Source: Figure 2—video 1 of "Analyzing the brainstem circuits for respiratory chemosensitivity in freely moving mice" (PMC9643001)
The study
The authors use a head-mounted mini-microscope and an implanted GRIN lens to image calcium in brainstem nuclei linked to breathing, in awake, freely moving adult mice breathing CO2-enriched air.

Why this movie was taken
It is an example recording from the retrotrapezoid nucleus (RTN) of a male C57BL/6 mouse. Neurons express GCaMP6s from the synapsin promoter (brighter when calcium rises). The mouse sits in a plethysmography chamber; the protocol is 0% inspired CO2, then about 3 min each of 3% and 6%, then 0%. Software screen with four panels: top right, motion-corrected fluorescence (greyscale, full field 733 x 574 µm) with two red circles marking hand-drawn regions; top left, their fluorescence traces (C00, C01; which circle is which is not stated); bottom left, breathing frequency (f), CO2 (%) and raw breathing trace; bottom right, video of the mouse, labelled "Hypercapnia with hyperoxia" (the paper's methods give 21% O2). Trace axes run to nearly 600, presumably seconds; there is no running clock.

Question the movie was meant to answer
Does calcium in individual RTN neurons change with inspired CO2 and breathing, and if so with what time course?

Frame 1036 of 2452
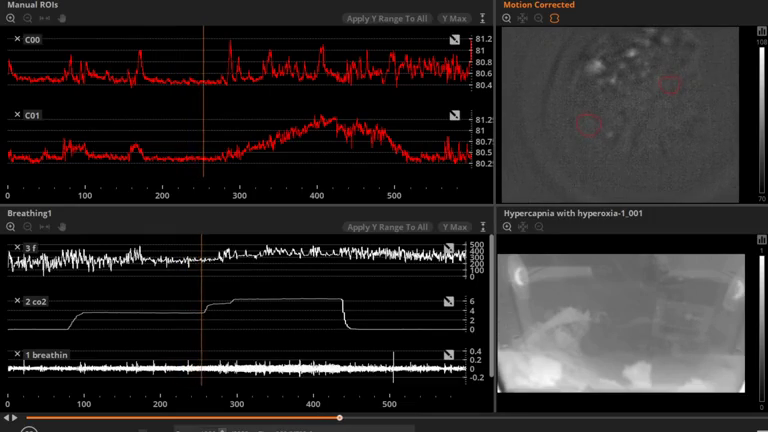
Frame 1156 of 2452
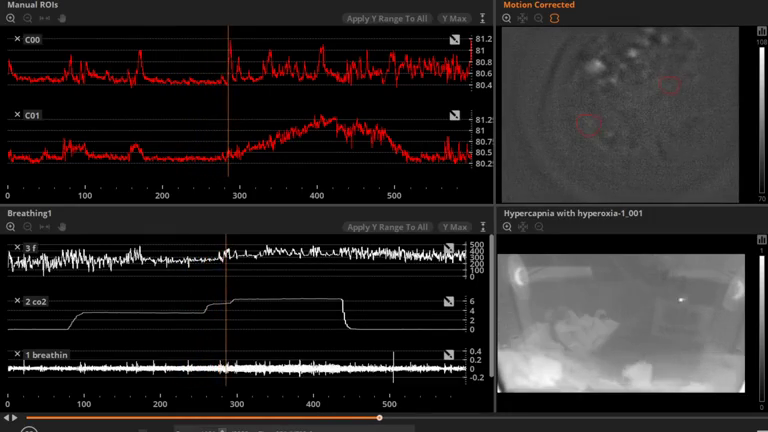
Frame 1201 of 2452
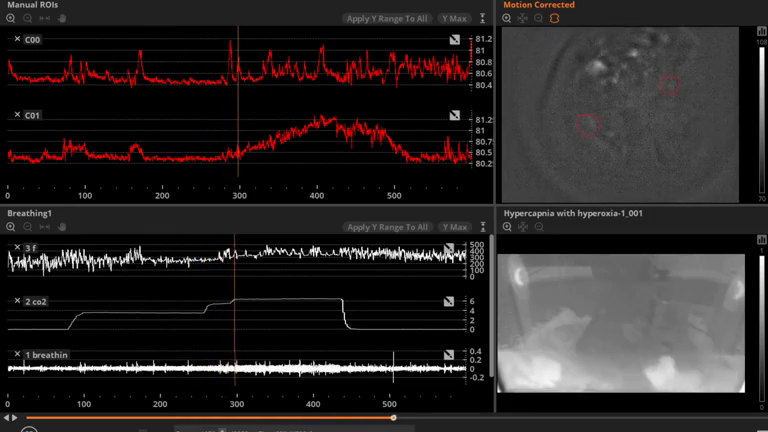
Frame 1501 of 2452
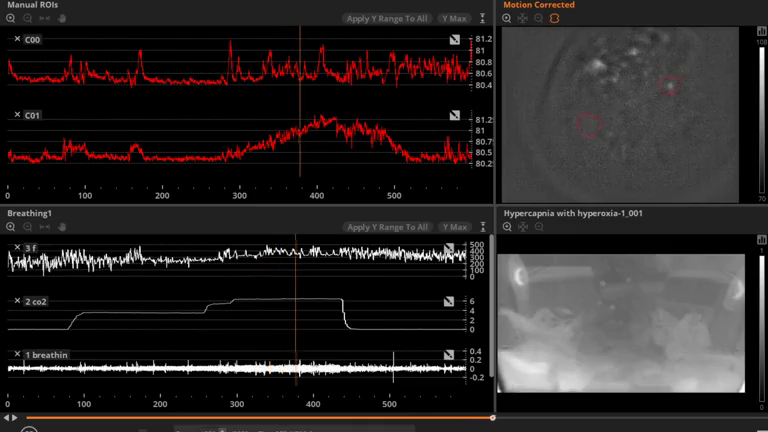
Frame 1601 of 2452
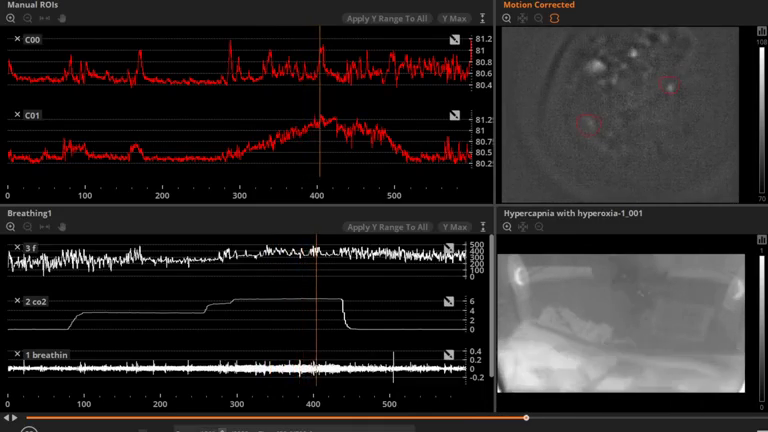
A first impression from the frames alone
C01's ramp starts when the mouse rouses, so arousal may gate its CO2 response. Seen: C01 stays flat through nearly three minutes of quiet rest at about 3.5% CO2 and for the first 20-30 s after CO2 rises again. It lifts off near 285 s, in the same seconds that the mouse moves abruptly after a posture shift and breathing jump near 276 s. It then keeps climbing through settled periods. Inference: dose and behavioural state are confounded. The cell may need both high CO2 and an awake, aroused brain, with arousal opening a gate that acid drive then uses. The notes argue against arousal as the direct drive, since activity alone without CO2 fails to raise C01, but not against arousal as a permissive signal.

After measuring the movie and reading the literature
Late CO2 ramp coincides with moving; gate untested
In one brainstem neuron, in one recording, a slow calcium rise in high CO2 began within about 10 seconds of a resting mouse starting to move, but a slow CO2 response with a threshold predicts much the same start, so the movie cannot tell whether arousal was needed.

The deciding tests cannot be run here: there is one cell, one CO2 cycle, no EEG and no repeat. What follows is about C01 alone.

C01 is the upper-right circle (pixel r = 0.96). Its rise is local: the core brightens from about 70 to 92 grey levels at 6% CO2 while the surround stays flat or dips slightly.

The timing the first reader noticed is largely there. From 180 to 273 s the mouse is almost motionless and C01 is flat, including about 15 s after CO2 steps up at 257 s. The mouse first shifts at 275-277 s and moves strongly at 283-289 s. Fits place the ramp's start at 271-281 s, with intervals spanning 267-287 s. The one ramp and the movement therefore coincide.

The 3.5% stage, however, was not continuous rest. The mouse was active at about 70-108 s and 158-176 s, and C01 rose by about 0.2 units and fell back both times. The second spell, with 3.5% CO2 fully on board, shows that activity was not sufficient at that dose. A gate would also need a CO2 threshold.

With a threshold, a gate may not be needed. Slowly filtered CO2 predicts onset at 284 s, though near-best fits span 258-298 s, and 218-306 s when that stretch is withheld. A latch opening at the movement fits slightly worse, 11.5% against 8.8% unexplained. The threshold was tuned to the same trace, so this margin is not decisive. The slow fall agrees: C01 stays above half-height about 50 s after CO2 leaves, then reaches baseline in an active mouse. Tissue CO2 loading would explain this but was not measured.

Some measurements lean the other way. At 303-328 s, mostly settled, the displayed trace climbs at about two-thirds of its later, active rate, although the raw pixels climb at over four-fifths. Two of three red raphe traces also begin to rise beside a movement bout.

Rising CO2 wakes sleeping mice within tens of seconds at 10%, so movement and C01 may both follow CO2. In the source paper's urethane panel, 2 of 8 traces are graded, one clearly ramping; these are not C01.

Figure 2F already plots this cell and its late ramp. Wake-dependent RTN chemosensitivity is published at the level of breathing. An arousal gate in C01 is possible, untested, and not needed to explain the trace.

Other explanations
1. Arousal as permissive gate, with a CO2 threshold. For: 1 of 1 ramp starts within about 10 s of movement; rise is slower in the settled stretch by the displayed trace; 2 of 3 red raphe traces also start beside a bout. Against: 1 of 1 active spell at 3.5% gave no ramp; CO2 alone predicts a similar onset; latch fit slightly worse. About 15%.
2. Common cause, CO2 driving both waking and C01. For: 10% CO2 wakes sleeping control mice at a mean 17 s; movement here comes about 18 s after the 257 s step. Against: CO2 here was 5-6%, and sleep was not scored. Not exclusive of the best explanation; about 50% as the reason for the coincidence.
3. Drive from tidal volume or ventilatory effort. Frequency stays about 350-400 after C01 falls; tidal volume not tested. About 15%.
4. Arousal as direct drive: explains bumps, not the return to baseline during activity. About 5%.
5. Motion, focus or neuropil artefact: local rise, flat surround. Under 5%.
Caveat: nominal CO2 bars in Figure 2F begin about 15 s before the sensor trace rises (by eye), so gas arrival is uncertain by that much, and the bump at 71 s cannot be called CO2-free.

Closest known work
PMC3921571 (orexin review, opened), nearest for the idea: blocking OX1 receptors in the RTN cuts the 7% CO2 response by 30% in waking and 9% in sleep. Same: wake-dependent RTN chemosensitivity. Differs: ventilation, not a single cell.
PMC9643001 (source, opened): the same traces plotted; anaesthesia effect shown, not natural arousal.
PMC11128025 (opened): parabrachial FoxP2 calcium rises with waking and CO2, and with CO2 in NREM without arousal. Different nucleus, with EEG.
PMC7265411 (opened): CO2-induced waking, mean 17 s at 10% CO2.
PMC11087052, PMC4429526: search results only.
LEFT AS NEW: only the measured coincidence of one cell's ramp with movement, which does not by itself support a gate.

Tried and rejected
First digitisation had a wrong pixel scale, redone in a check. Automatic CO2 tracing failed in places; line rows were read instead. Linear low-pass of CO2 without threshold leaves 32% unexplained. Adapting RTN cells follow movement (2 of 2 measured, r = 0.61-0.62 with log motion) and so do not test a graded cell. Raphe movement bouts at 350-380 s in 6% left C10 at baseline and gave C32 brief peaks. Searches found no direct recording of RTN calcium across sleep and waking. My earlier wording that the climb is plain only from 303 s, and that urethane graded cells in general ramp, was too strong and is narrowed here.

